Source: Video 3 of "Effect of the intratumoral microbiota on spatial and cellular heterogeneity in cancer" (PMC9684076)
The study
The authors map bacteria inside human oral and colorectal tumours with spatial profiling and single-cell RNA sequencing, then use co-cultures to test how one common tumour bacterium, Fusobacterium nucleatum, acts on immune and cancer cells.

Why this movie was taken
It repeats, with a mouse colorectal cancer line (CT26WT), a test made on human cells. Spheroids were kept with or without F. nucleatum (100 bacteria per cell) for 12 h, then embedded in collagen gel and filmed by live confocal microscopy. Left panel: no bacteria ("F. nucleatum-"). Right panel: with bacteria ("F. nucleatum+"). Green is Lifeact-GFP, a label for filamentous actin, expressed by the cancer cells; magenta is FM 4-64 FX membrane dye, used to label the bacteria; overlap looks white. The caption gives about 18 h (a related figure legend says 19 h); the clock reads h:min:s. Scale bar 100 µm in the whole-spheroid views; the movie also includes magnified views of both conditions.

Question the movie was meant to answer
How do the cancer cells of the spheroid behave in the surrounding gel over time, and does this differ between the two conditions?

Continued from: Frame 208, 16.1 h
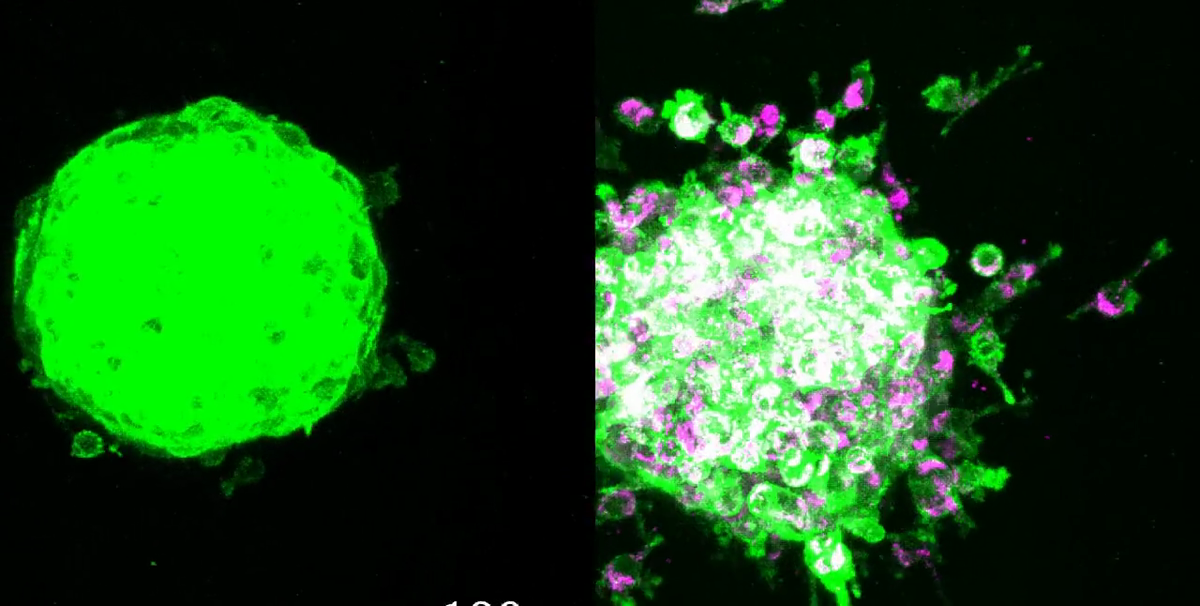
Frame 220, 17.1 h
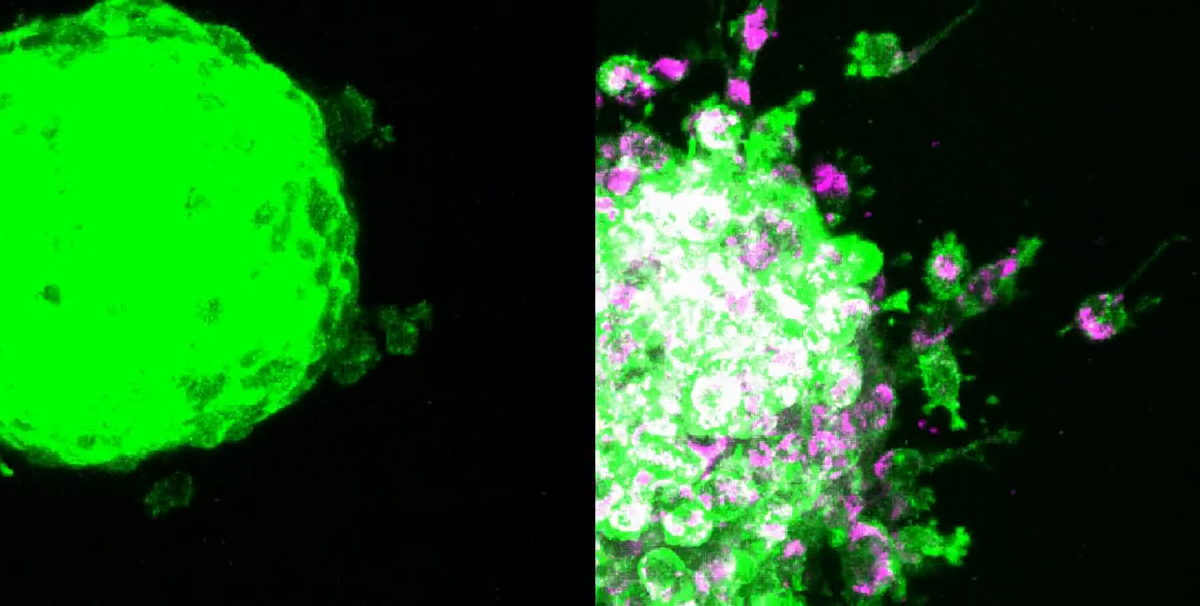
The bacteria-exposed cells keep cycling between gripping and releasing the collagen. Two real time steps appear within the magnified pauses, probably ten minutes each, to about 19:40, so these switches are fast. In the first, the side escapee spreads a second, broad front beside its long thin one and stretches its rear; in the second, that front narrows and its FM 4-64-rich body rounds to about 21 µm, leaving a hair-thin process. The upper flank cell likewise loses its inward arm and becomes compact on one long thread. Both probably lost anchors, with cortical tension rounding the body while one attachment, or a retraction fibre, remains.

The tightly round cell near the escapee regains short protrusions around an FM 4-64-positive interior. This makes early death less likely than a pause, though blebbing is possible; no division is seen. The branched cell beneath it withdraws its long process and broadens, while a rim cell below keeps out a long, thin one that was already present, so protrusion is not synchronised between cells.

The bacteria-free spheroid stays cohesive: its tiny spike disappears, and nearby shed cells grow short branches without clear travel.

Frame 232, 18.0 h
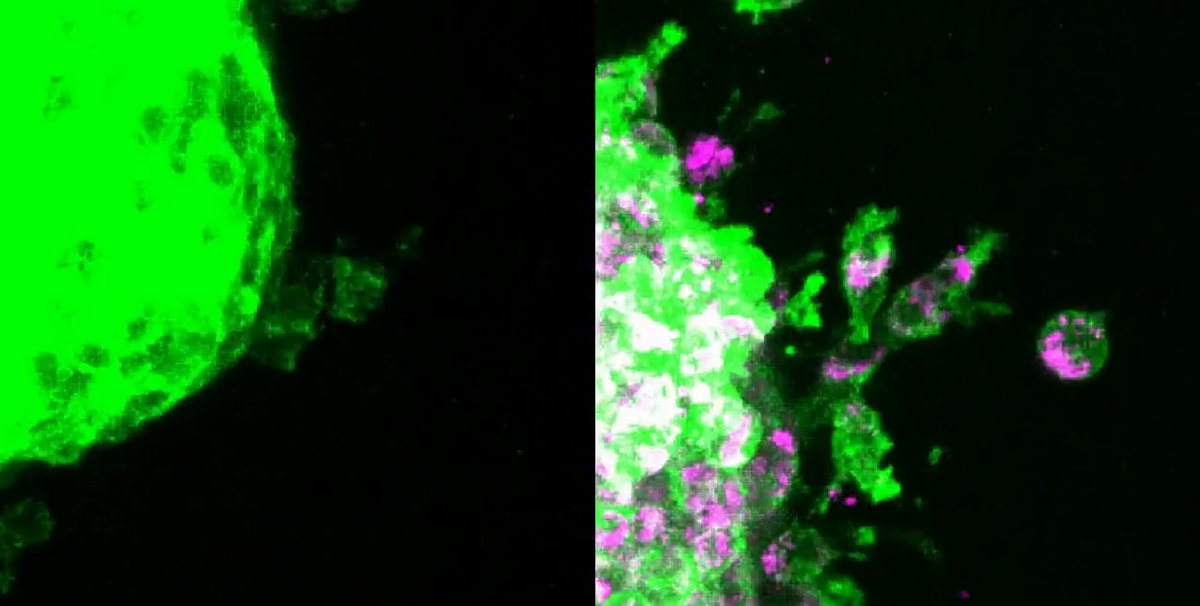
The bacteria-exposed cells swap states again, some respreading as others let go, in a single real time step within the magnified pause, probably ten minutes, to about 19:50. The tightly round cell near the side escapee elongates into a spindle with a Lifeact-rich front and a tapered rear, carrying FM 4-64 in its body. Its axis runs along the rim rather than outward, so regained polarity does not yet mean further escape. Its recovery argues strongly against early death and, with no second cell appearing, supports a pause.

The escapee does the opposite: it loses its hair-thin process and becomes a smooth sphere about 21 µm across, no larger than its body was before once magnification is allowed for. Mitotic rounding would fit, and so would complete de-adhesion; swelling before death is not supported, and no furrow is visible. Its neighbour rounded to a similar size and respread without dividing, so roundness alone does not predict division. The rim cell's long thin process has also mostly gone, so it anchored only temporarily.

Beside the bacteria-free spheroid, shed cells become slightly more angular and extend faint short processes. Their actin machinery therefore works, yet they stay near a smooth, cohesive rim.

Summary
A spheroid holds together by cell-cell adhesion and cortical actin tension. A cell escapes when protrusion and grip on collagen overcome that cohesion. The bacteria-free cells mostly kept this balance: their rim stayed smooth and most probes retracted. One extension lasted from about 5:50, and a cell followed it out by 11:50; about three shed cells lay roughly 15 µm from the mass by 14:50, branched later and hardly travelled.

The bacteria-exposed spheroid began lumpy and FM 4-64-rich. Over the first 6 h its outline smoothed and its Lifeact signal rose, while its projected area grew slightly. Lifeact-rich tufts spread around the rim from 6:50, cells first pulled clear around 9:50, and single cells were leaving around most of the rim by 14:50. By 18:00 cells were scattered through the gel, the farthest about 100 µm out, often with an actin-rich front and an FM 4-64-rich body behind.

Escaped cells alternated between stretching and rounding, consistent with anchoring and releasing. One rounded cell became two-lobed by 19:00, probably dividing. The later magnified views advance in a few steps, probably ten minutes each, to about 19:50, and show more spreading and rounding beside a still-cohesive control.

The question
Cells of the bacteria-exposed spheroid invade the gel earlier, in greater numbers and farther, mainly singly; bacteria-free cells mostly stay in a cohesive mass. The spheroids are similar in size at 0:00, have diverged modestly by 8:50 and differ strikingly at 17:59:57. The magnified frames show polarised, separated cells against a smooth rim with a few shed neighbours.

The movie answers clearly for these two spheroids, but only partly for cause. There is one spheroid per condition, their surfaces differed from the start, and FM 4-64 signal appears in only one. It does not separate live bacteria from dye or handling, or identify the bacterial mechanism. In the study's matching movie of human cells, an exposed spheroid that starts compact also sheds single cells, within about 6 h, so a lumpy start is not required.

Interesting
1. Surface smoothing came before invasion: the exposed spheroid took about 7 h to form widespread tufts. Cells may need to rebuild cortical actin or change gene expression first, or simply recover from embedding. The sequence is clear, its cause uncertain. CT26 cells were found not to express E-cadherin or EpCAM [PMC4007559], so FadA acting on E-cadherin is an unlikely explanation. Test with imaging of the junction proteins these cells do express, replicate spheroids, and transcription inhibitors added at different times.

2. Some departing cells show strong Lifeact but little FM 4-64, for example the upper flank cell at 17:59:57. Bacteria might also mobilise uninfected neighbours through secreted signals, but FM 4-64 fell to about half its starting brightness by then, so weak staining may be fading rather than absence of bacteria. Confidence is low. Test with genetically fluorescent bacteria, mixed exposed and unexposed cells, and conditioned medium.

3. An FM 4-64-rich cell drew in its long process, rounded by 18:40, became two-lobed by 19:00, and its lobes then moved apart. Bacteria-associated cells may therefore divide after dispersing and pass bacteria to daughters. Division is likely but unproven, as is bacterial content; another cell rounded to a similar size and respread without dividing. Test with H2B-labelled nuclei, fluorescent bacteria and lineage tracking.

